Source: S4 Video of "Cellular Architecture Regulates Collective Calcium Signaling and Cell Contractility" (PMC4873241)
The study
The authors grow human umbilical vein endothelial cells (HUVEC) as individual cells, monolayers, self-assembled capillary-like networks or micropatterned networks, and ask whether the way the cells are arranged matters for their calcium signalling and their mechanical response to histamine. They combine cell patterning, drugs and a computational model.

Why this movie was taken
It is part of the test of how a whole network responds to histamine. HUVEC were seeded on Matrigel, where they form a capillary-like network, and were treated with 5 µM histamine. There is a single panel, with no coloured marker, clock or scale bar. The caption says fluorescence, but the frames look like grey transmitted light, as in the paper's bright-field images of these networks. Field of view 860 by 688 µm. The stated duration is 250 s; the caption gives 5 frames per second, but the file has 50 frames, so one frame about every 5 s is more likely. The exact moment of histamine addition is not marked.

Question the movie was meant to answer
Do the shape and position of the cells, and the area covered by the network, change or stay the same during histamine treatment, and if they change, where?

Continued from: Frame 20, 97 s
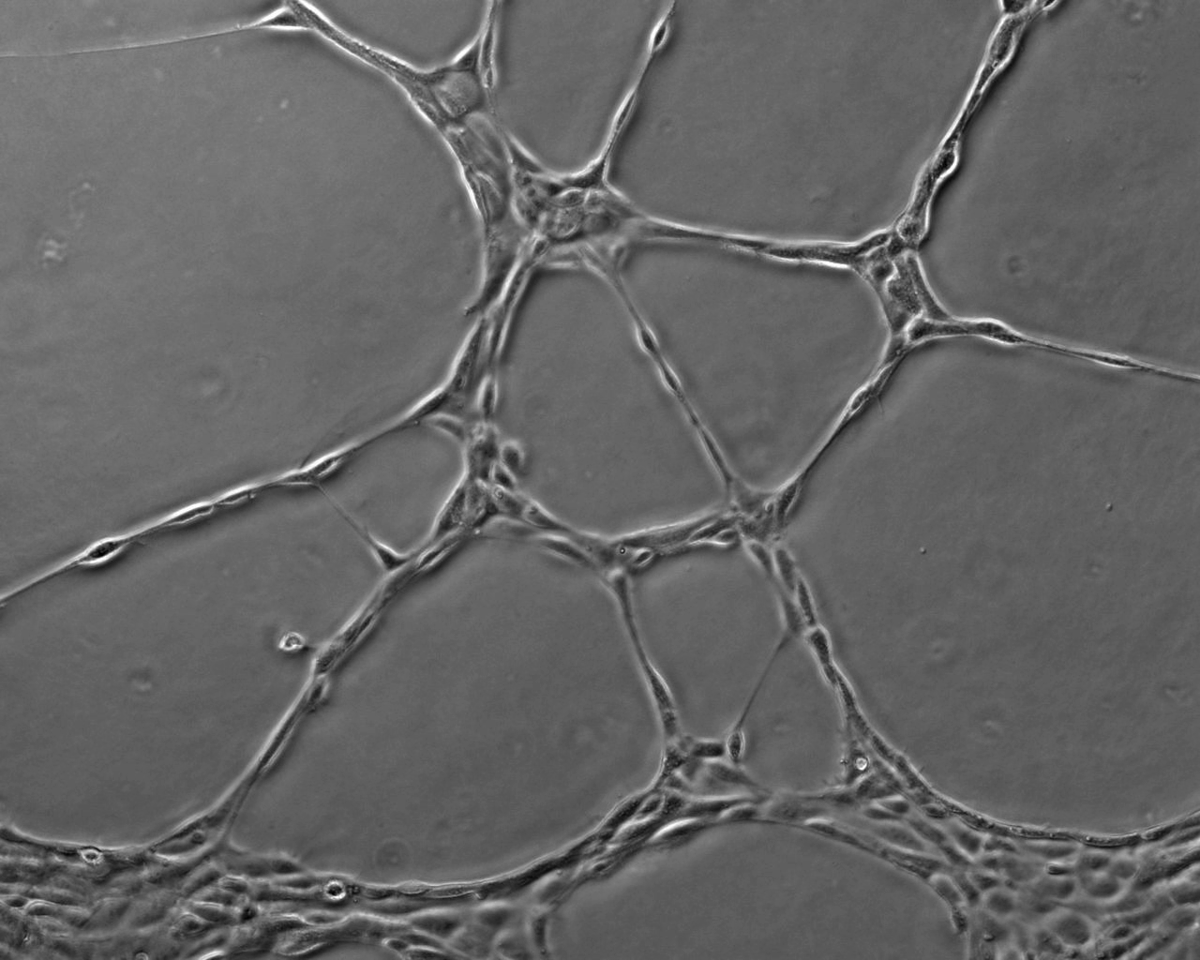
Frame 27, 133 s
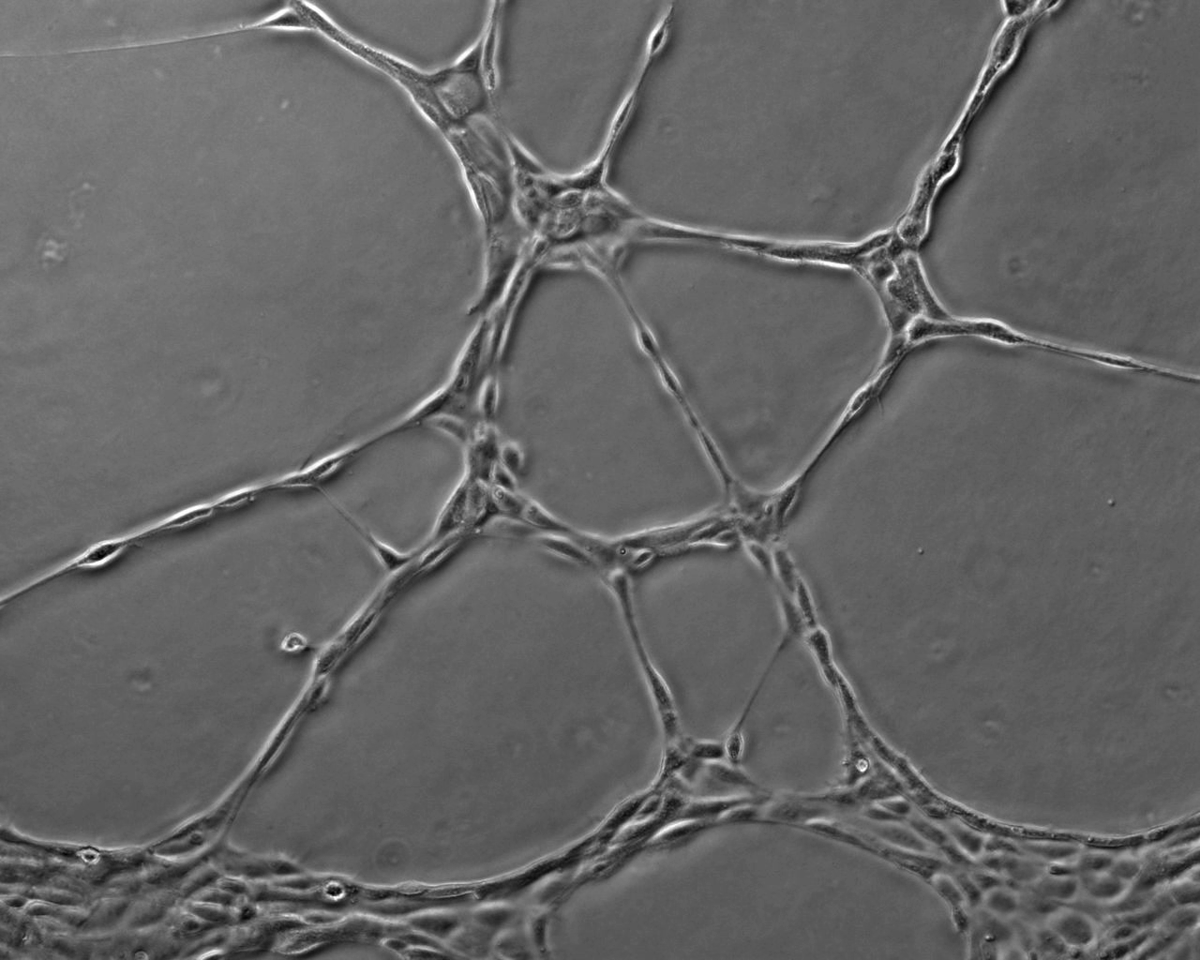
The network creeps toward a new shape, about two minutes after histamine if it arrived near 10 s. The median cell region moves only about 1 µm in these 36 s. The free-ended upper cord keeps drawing in, with its last cell advancing another 3 µm toward the node, and the blunt edge beside the large left-hand mesh retreats by a further 1-2 µm. The right-hand node has almost stopped, as expected where cords pull in several directions.

The lower cord of the large mesh continues outward by about 1.5 µm and remains smooth, with its cells in the same order. It is therefore displaced as a unit, most likely by uneven tension around it. The bridges remain attached and no gaps open in nodes or sheet.

The covered area has nearly levelled off, about 5% below its value at 10 s. The response looks like a modest contraction limited by matrix adhesions and neighbouring cords. Falling contractile drive and increasing resistance would both slow it, and these images cannot separate them.

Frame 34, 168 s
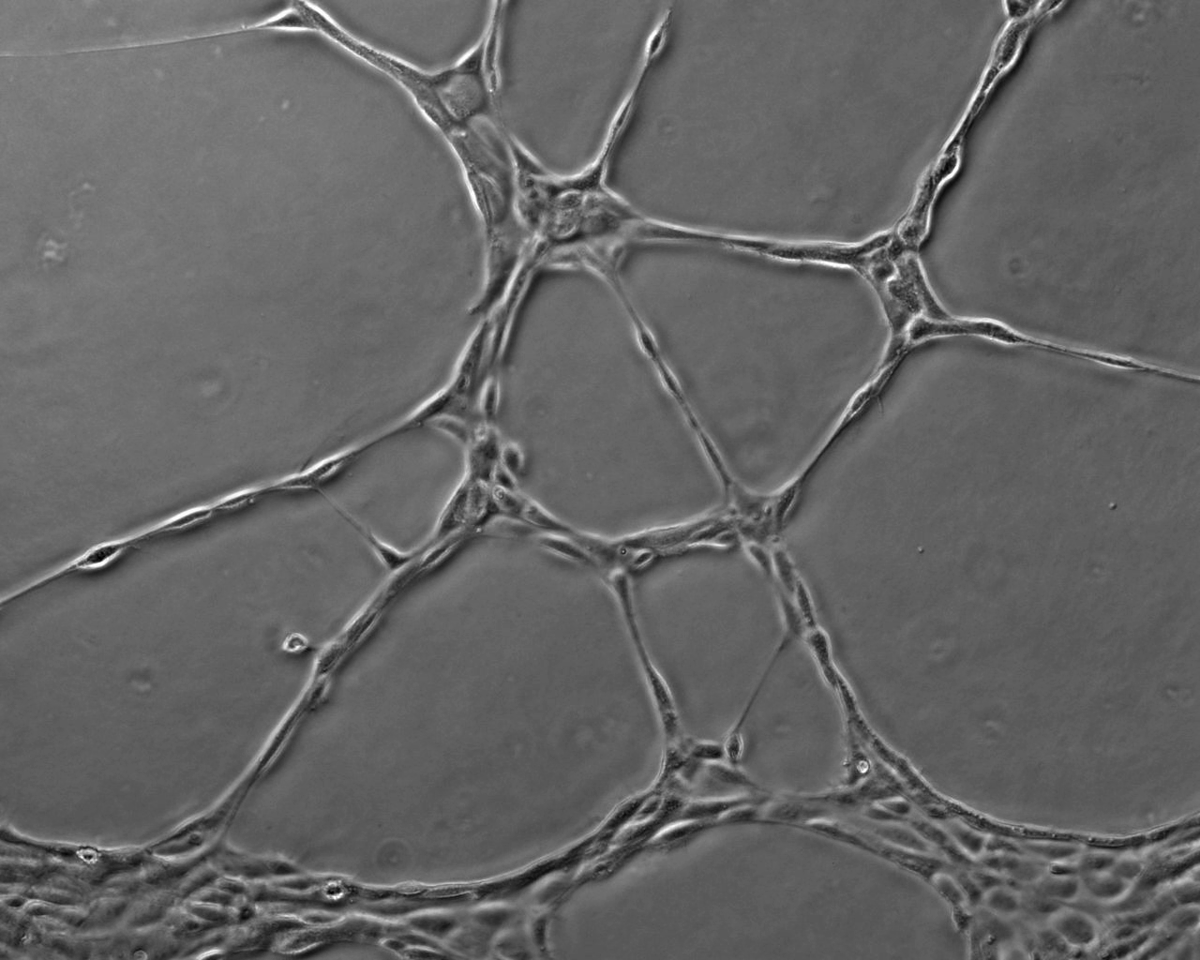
Most of the network is settling while its weakly held parts still retract, more than two and a half minutes after histamine if it arrived near 10 s. The median cell region moves less than half a micrometre in these 36 s, and the right-hand node is nearly still. The free-ended upper cord continues: its last cell moves another 3 µm toward the node, and the tapered process beyond the cell body now ends within view, having earlier reached beyond it. That end seems to be withdrawing, although a thread too faint to see could still hold it.

The blunt edge beside the large left-hand mesh retreats by another micrometre or so, and the lower cord of that mesh still moves slightly outward. The fine bridges hold and no gaps open.

In microvascular endothelial monolayers, histamine raises RhoA activity and junctional tension measurably at 3 min (PMC6125323). A similar sustained pull could explain continued retraction here after the fast phase, while multiply anchored nodes resist it. Delayed yielding of the gel is an alternative.

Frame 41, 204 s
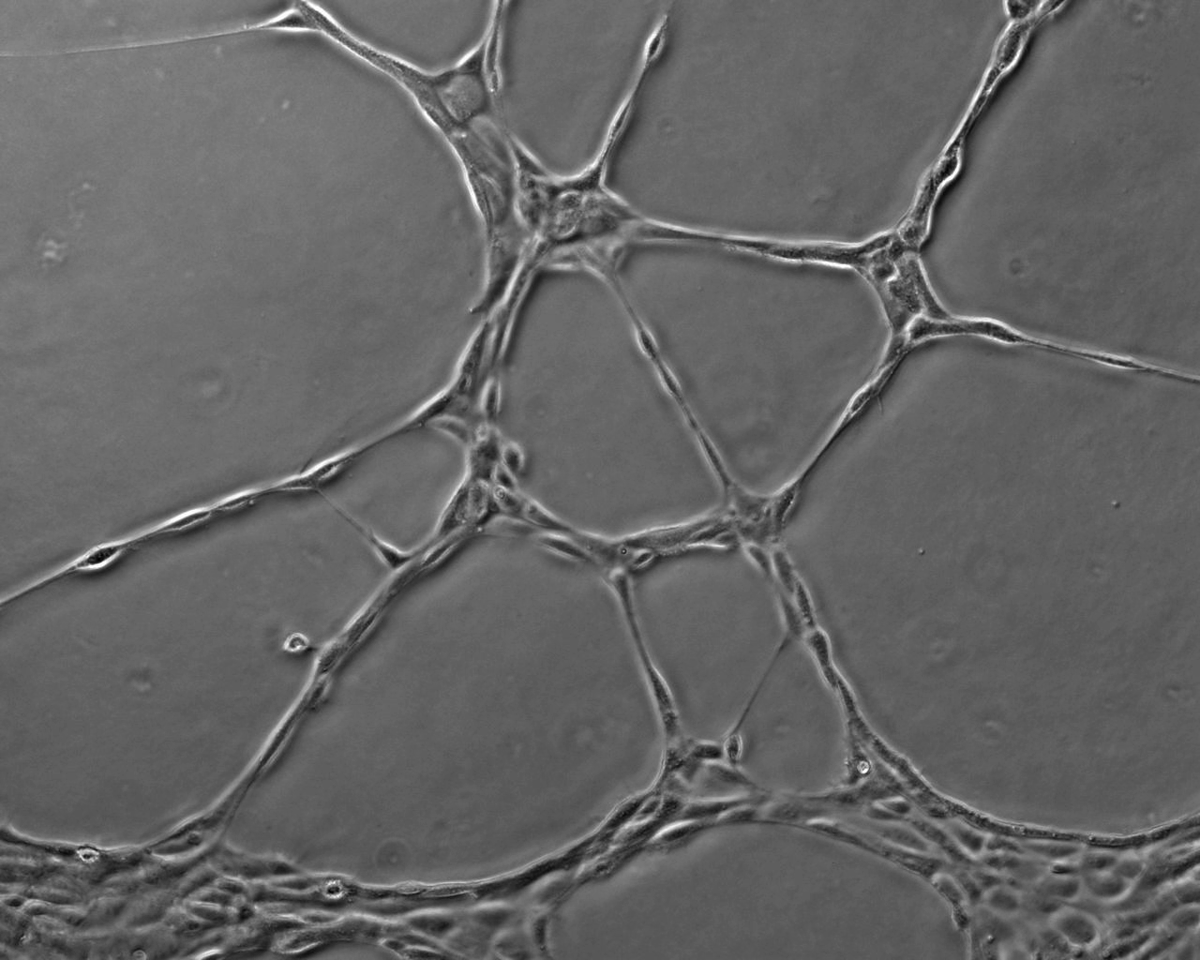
The network is close to a new mechanical balance, a little over three minutes after histamine if it arrived near 10 s. The median cell region shifts by only about half a micrometre, and the nodes hold within a fraction of that. The free-ended upper cord remains the exception: its last spindle-shaped cell moves about 3 µm more toward the node. The stretch from that cell to the cord's base is now about 10 µm, or 9%, shorter than at 10 s.

The blunt edge beside the large left-hand mesh retreats by another micrometre. By contrast, spans between multiply connected nodes have changed by only a few percent. This contrast suggests that cells throughout the network may pull, but those with fewer opposing attachments convert more of that pull into shortening.

The fine bridges stay attached and the sheet opens no visible gaps, so connections survive a contraction large enough to move cells. In endothelial monolayers histamine can disrupt the barrier within minutes; small junctional leaks would not be resolved here.

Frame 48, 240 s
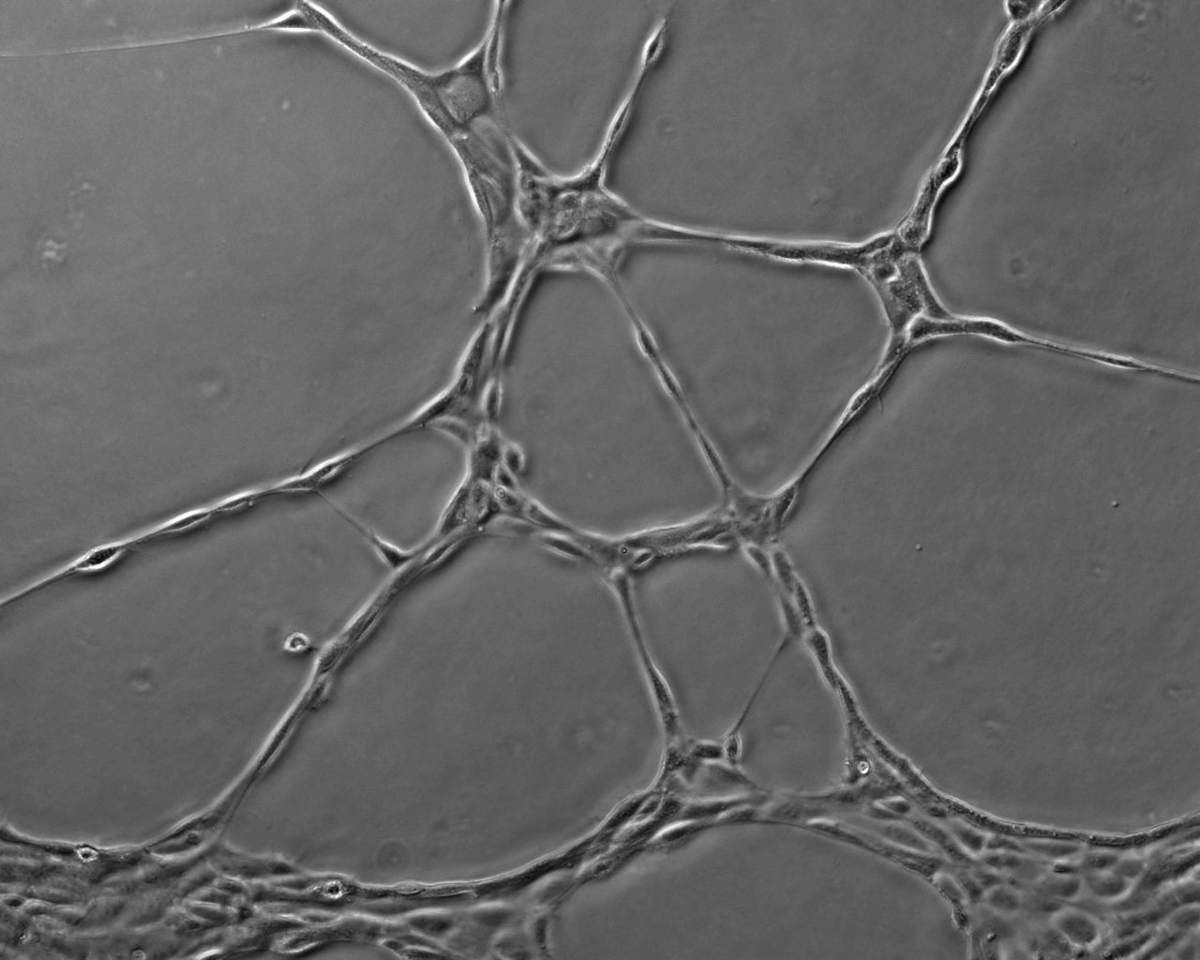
The network has almost stopped moving and does not spring back, nearly four minutes after histamine if it arrived near 10 s. The median cell region moves about 0.3 µm in these 36 s. The free-ended cord and the blunt edge beside the large left-hand mesh still creep by roughly a micrometre or less, while the main nodes hold almost still. Fine bridges remain attached.

The accumulated change is clear even though each late step is small. Since 10 s the median region has moved nearly 8 µm, the last cell of the free-ended cord more than 20 µm, and the blunt edge 12-14 µm. The traced area of cells and their bright edges is about 5-6% smaller, with most of that loss complete before 100 s.

Cells therefore keep their neighbours but not their positions. Lack of recoil argues against a brief twitch that has relaxed. Sustained tension or lasting deformation of the gel could maintain the new shape, and no force signal here distinguishes them. Small junctional openings within the nodes also cannot be excluded.

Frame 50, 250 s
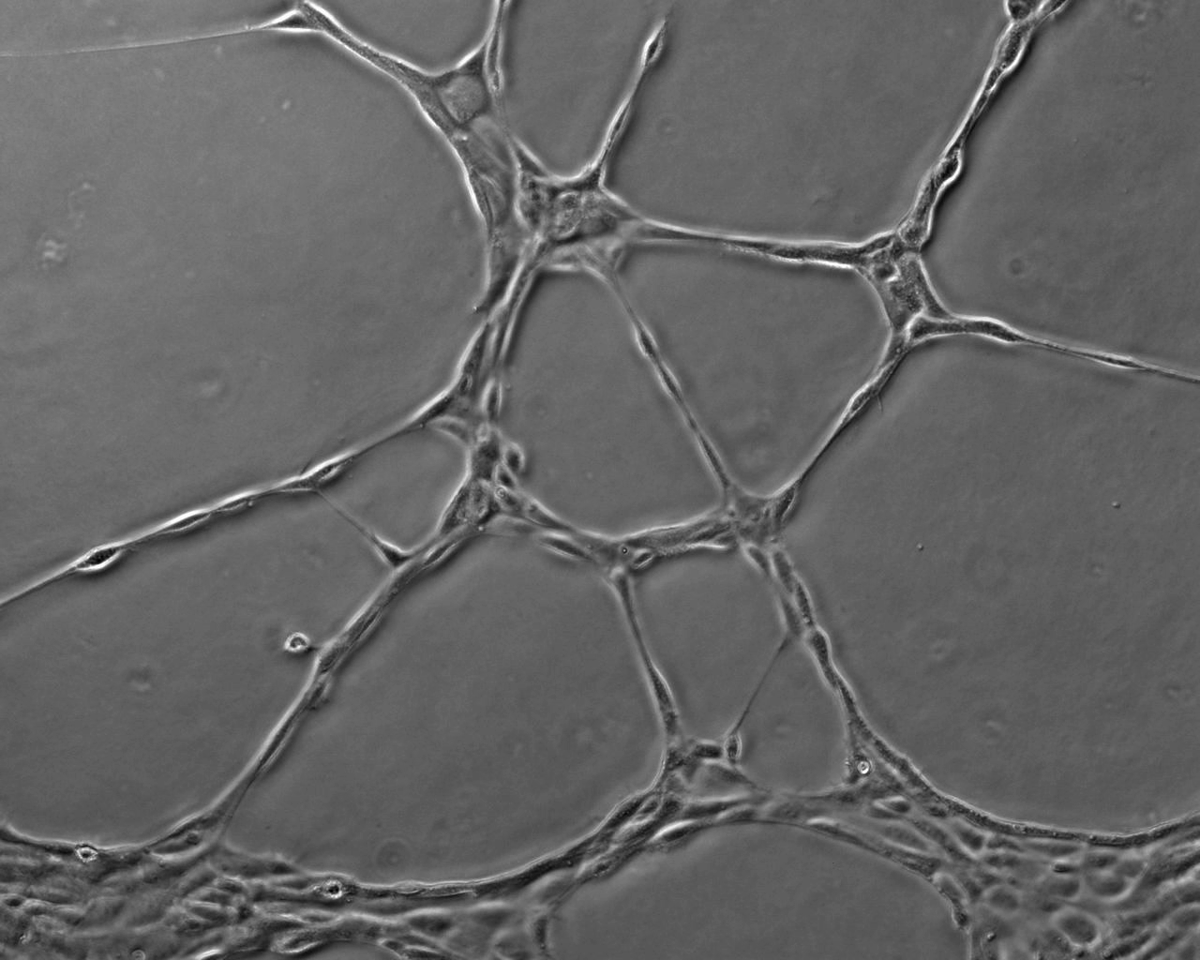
The network ends nearly still: in these last 10 s the median cell region moves only about 0.1 µm. The cells keep the shape they reached after about four minutes of probable histamine exposure, with no recoil, no broken bridge and no visible gap in the nodes or sheet.

The free-ended cord shows what the contraction did. Since 10 s its last spindle-shaped cell has moved about 23 µm toward the node, partly because the base itself moved and partly because the stretch between them shortened from roughly 112 to 101 µm, about 10%. Spans between the main nodes changed by about 3% or less. Strong added pull where an end is poorly anchored, beside restraint where cords oppose one another, would produce this difference.

The connected layout, then, is conserved while positions and some shapes are not. The fast onset and gradual stop fit calcium-driven myosin contraction meeting adhesion and gel resistance, but the images do not measure calcium, force or the moment of addition.

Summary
HUVEC on Matrigel form a network in which spindle-shaped cells pull on one another through junctions while matrix adhesions resist. Histamine can add to that pull through H1 receptors, calcium and myosin.

The cells hold still at 0-5 s. An abrupt optical change and loss of loose particles by 10 s probably mark fluid addition. By 20 s the network is moving: the median cell region travels 1 µm by then, about 4 µm by 61 s, 5.5 µm by 97 s and 8 µm by 250 s. Neighbouring regions go in different directions. The free-ended upper cord changes most: its last cell moves about 23 µm toward the node, and its measured stretch shortens by about 10%. The blunt edge beside the large left-hand mesh retreats by 12-14 µm. The main nodes move about 5 µm, and spans between them change by about 3% or less. Fine bridges stay attached and no clear gaps open, so the cells contract modestly while keeping their connections.

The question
The layout and most cell shapes persist, but cell position changes across the network. The companion HBSS recording shows this same field, ending in the state where this movie begins, and there the median region moves only about 0.4 µm. Stage drift cannot explain opposing movements either. Covered area, including bright cell edges, falls by about 5-6% from 10 to 250 s, mostly before 100 s; the HBSS field stays nearly constant. That estimate excludes the abrupt contrast jump at 5-10 s and is less secure than the displacement. Individual meshes differ: the right central mesh grows by about 11%, while the left central one shrinks by 8-9%.

Histamine-driven contraction is the best explanation. The addition time is unmarked, and the HBSS recording shows no moment of fluid addition, so a mechanical effect of adding fluid is not fully excluded.

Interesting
1. The free-ended cord shortens more than spans held between nodes. Weak anchorage may let added myosin force become shortening, whereas opposing cords hold length. Sure of the movement, unsure of the cause: the cord initially runs out of view, so its anchor is unknown. Test: cut single cords by laser before histamine, with and without a Rho kinase inhibitor, and track gel beads.

2. Displacement is fastest in the first half minute, near 0.1 µm/s, then slows more than tenfold without recoil. A brief calcium-driven contraction could reach a new force balance, or the gel could yield and creep. In a companion network, calcium rises across the cords within about 3 s; nuclei in another move by about 5 µm. Sure of the time course, moderately sure of the link. Test: image calcium and traction together, against vehicle added during recording and an H1 blocker.

3. A smooth, rounded area, about 30 µm across, is distinct in the upper-left junction from 10 s and gains a cleaner outline later. It might be a rounded cell, a vacuole or an early lumen revealed by the optical change. Low confidence. Test: confocal stacks with membrane dye and fluid-phase dextran.

